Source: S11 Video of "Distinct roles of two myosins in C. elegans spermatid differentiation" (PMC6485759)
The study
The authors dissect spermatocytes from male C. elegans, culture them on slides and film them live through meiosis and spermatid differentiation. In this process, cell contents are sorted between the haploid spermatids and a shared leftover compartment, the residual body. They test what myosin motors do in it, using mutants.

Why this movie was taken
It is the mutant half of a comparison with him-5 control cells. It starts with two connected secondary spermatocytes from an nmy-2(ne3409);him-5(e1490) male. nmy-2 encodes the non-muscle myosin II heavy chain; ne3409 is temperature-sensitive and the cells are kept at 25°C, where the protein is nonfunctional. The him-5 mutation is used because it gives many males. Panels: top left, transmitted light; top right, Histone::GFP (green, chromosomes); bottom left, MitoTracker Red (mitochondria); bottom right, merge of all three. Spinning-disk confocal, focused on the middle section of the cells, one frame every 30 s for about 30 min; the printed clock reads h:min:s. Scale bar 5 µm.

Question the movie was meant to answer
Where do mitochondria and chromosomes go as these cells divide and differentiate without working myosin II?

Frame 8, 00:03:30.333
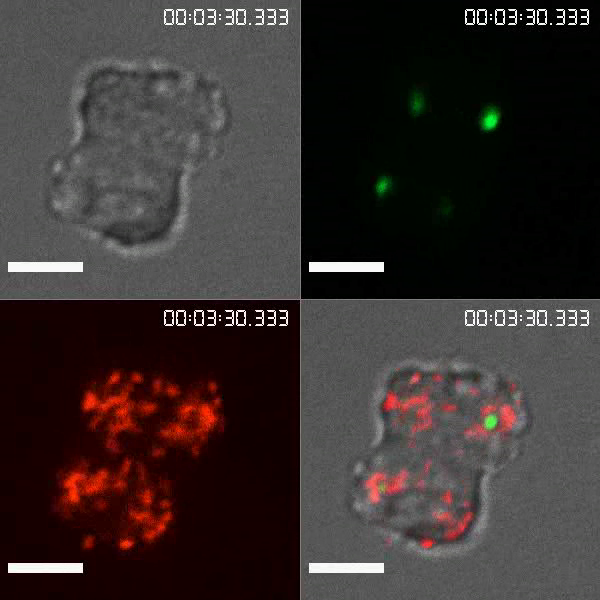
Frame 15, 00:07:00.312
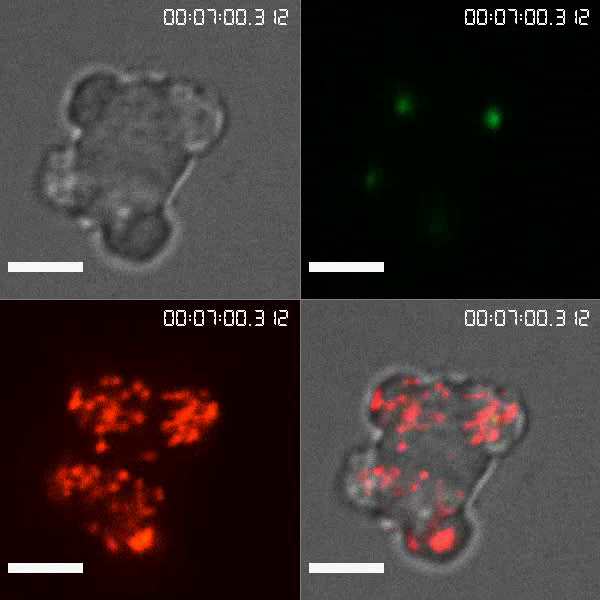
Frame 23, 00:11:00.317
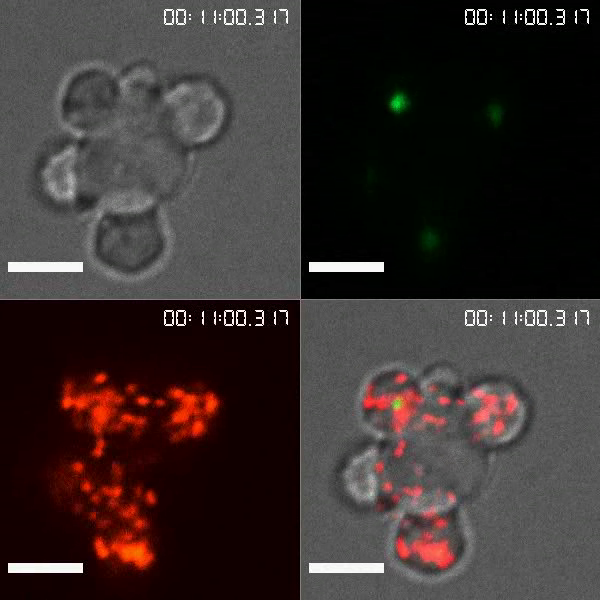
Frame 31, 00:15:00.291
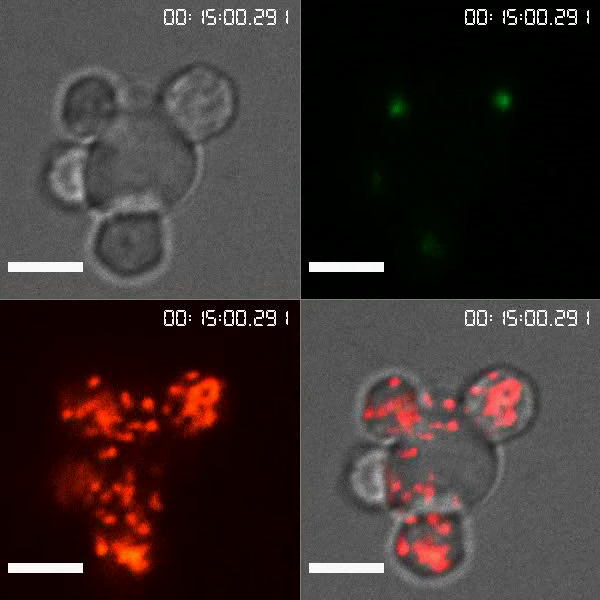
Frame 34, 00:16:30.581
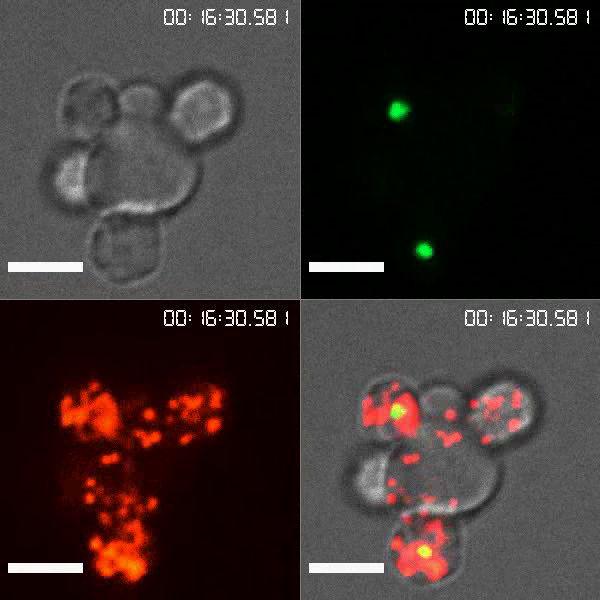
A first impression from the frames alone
The mitochondrial ring around chromatin may be set up in anaphase, before any bud exists. At 3:30-4:00 the mitochondria around the far chromosome set close from a crescent into a ring, and its hollow coincides with the Histone::GFP spot. A ring whose hollow roughly matches the chromatin position recurs in the same bud at about 14:00-15:00 and 27:00. The sister bud shows a clear ring from 19:30. The notes treat the ring mainly as a late bud feature with unknown start. The early ring suggests that chromosomes entering the polar mitochondrial cluster, or organelles gathered around the spindle pole, already create the mature spermatid layout, with no need for NMY-2 or for confinement in a bud. Continuity of the ring between these times is inference, because focus shifts interrupt it.

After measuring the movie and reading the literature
Mitochondria ring one chromosome set before budding
In one pair of worm sperm-forming cells lacking working myosin II, one of four separated chromosome sets was clearly ringed by mitochondria before any bud formed, but the movie does not show that this ring lasts, and the sister set, when in focus, gained its ring only much later.

The key test, following the ring in three dimensions from anaphase into the bud, cannot be run on this single-plane movie of two cells, and the best substitute points the other way: the sister chromosome set is bright at 16:30 and at 20:00-20:30 but has no centred hollow, and its ring becomes robust only from 22:00.

The early ring itself is real, in 1 of 4 chromosome sets. In the upper-right set, mitochondria form a pole-side crescent in frames 5-7 and a closed ring in frames 8-10 (3:30-4:30), its hollow within 0.2 µm of the histone centre. A random point in the mitochondrial mass comes that close to so strong a hollow about 0.3% of the time per frame, though this was the best of four sets. No bud neck is visible there until about frames 15-18. The other three sets are mostly dim and show no clear early ring.

The claimed recurrences are poor. At 14-15 minutes the obvious hollow lies about 0.6 µm beside a dim histone spot; at 27:00 the dip is shallow and off centre. Centred hollows are found almost only when histone is bright (29 of 47 frames at peak 200 or more, 4 of 144 below), so most gaps in the record are uninformative rather than evidence of loss.

How chromatin becomes surrounded is partly visible. Mitochondria already flank and nearly surround both metaphase plates. During anaphase the poleward excess of mitochondria disappears or shrinks in the three sets with usable signal; the fourth is too dim to count and later reverses. My first idea, chromosomes entering a stationary cluster, fails: with mitochondria frozen, upper-right and lower-left chromatin would have overshot the cluster. Chromosomes and mitochondria rearrange together. Whether spindle, pole or simple exclusion by chromatin is responsible is untested.

The control movie S2 has similar clusters and one ring-like spermatid but no DNA label, so it is no repeat. Control stills in Fig 3A are compatible with the same behaviour. The source paper reports two mitochondrial domains and counts mitochondria in residual bodies, and its Fig 7 model draws no ring. The Auanema paper states that partitioning co-opts the anaphase II axis. What is left is a small new detail: in one mutant cell, one chromosome set was ringed before budding. That this is the mature layout, or that it persists, is not shown.

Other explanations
1. Early arrangement is loose; the mature ring is built or tightened later in the bud. FOR: UL, with bright histone, has no centred hole at frame 34 (16:30) or 41-42, then deepens 0.36 to about 0.6 between 22:00 and 24:30; UL at peak 100-200 has a centred hole in only 2/19 frames and UR in 0/10; late UR is weak. AGAINST: bright is not proof of exact mid-plane, and centred holes are largely confined to peaks of 200 or more, so most absences are uninformative. About 55%; currently favoured over persistence of a finished ring.
2. Chance gap. AGAINST for frames 8-10: P about 0.003 per frame for a strong hole, three consecutive non-independent frames, progressive closure. FOR: UR was chosen as the best of four sets. About 5% for the early ring, about 60% for the 14-15 min hollow.
3. Channel offset or bleed-through. AGAINST: panels register to 1 px; UL is centred (0.4-1.8 px) in frames where UR is 5-10 px off. Under 3%.
4. Active recruitment of mitochondria to chromatin or pole. FOR: mitochondria must also move, and the UR cluster centroid moves outward about 1 µm. AGAINST: they already lie beside the poles and plate at metaphase. About 25%, not separable without a pole marker.

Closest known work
Nearest opened paper: PMC6485759 (source). Same movie, same partition of mitochondria into polar domains before residual-body growth. Left as new: one measured ring around chromatin at 3:30-4:30, before a bud neck, in nmy-2.
PMC9713428 (opened; Auanema rhodensis): says C. elegans partitioning co-opts the anaphase II axis and mitochondria go to the sperm side; in Auanema they follow the X-bearing mass. Same principle; fixed cells, other species, no ring or myosin II test in the passages read.
PMC8527485 (opened at "mitochondri"): spermatids keep chromatin, mitochondria and FB-MOs; no layout.
PMC6027868 (opened at search terms): electron-dense halo around sperm chromatin, formed shortly after budding; a different structure.
PMC2720455, PMC6713755, PMC10136096 (opened at "mitochondri"): no match, no match, and nothing on layout.
PMC7101234: search listing only. Winter 2017, Ward 1981 and Wolf 1978 are cited in opened papers but were not read; older electron microscopy could already show the mature layout.

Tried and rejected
My first version said chromosomes enter a waiting cluster at all four sets; the freeze test and LR's dimness and rebound narrowed this. The 14-15 min hollow as the chromatin's ring: rejected. Channel shift: rejected. Transmitted-light solidity as a bud clock failed (0.80 at frame 1, before any bud), so bud timing is by eye. First spot detection was swamped by scale bars; sets were tracked locally. A few regions in a check are clock digits and were ignored. At chromatin, UL red in frames 7-10 exceeds the annulus (1.06-1.52) and LL is near 1 from frame 9, so no hollow there, in dim frames. Sector count alone is only borderline against chance (0.02-0.10). LR's late ring is weak (10/22 any, 0/22 strong).

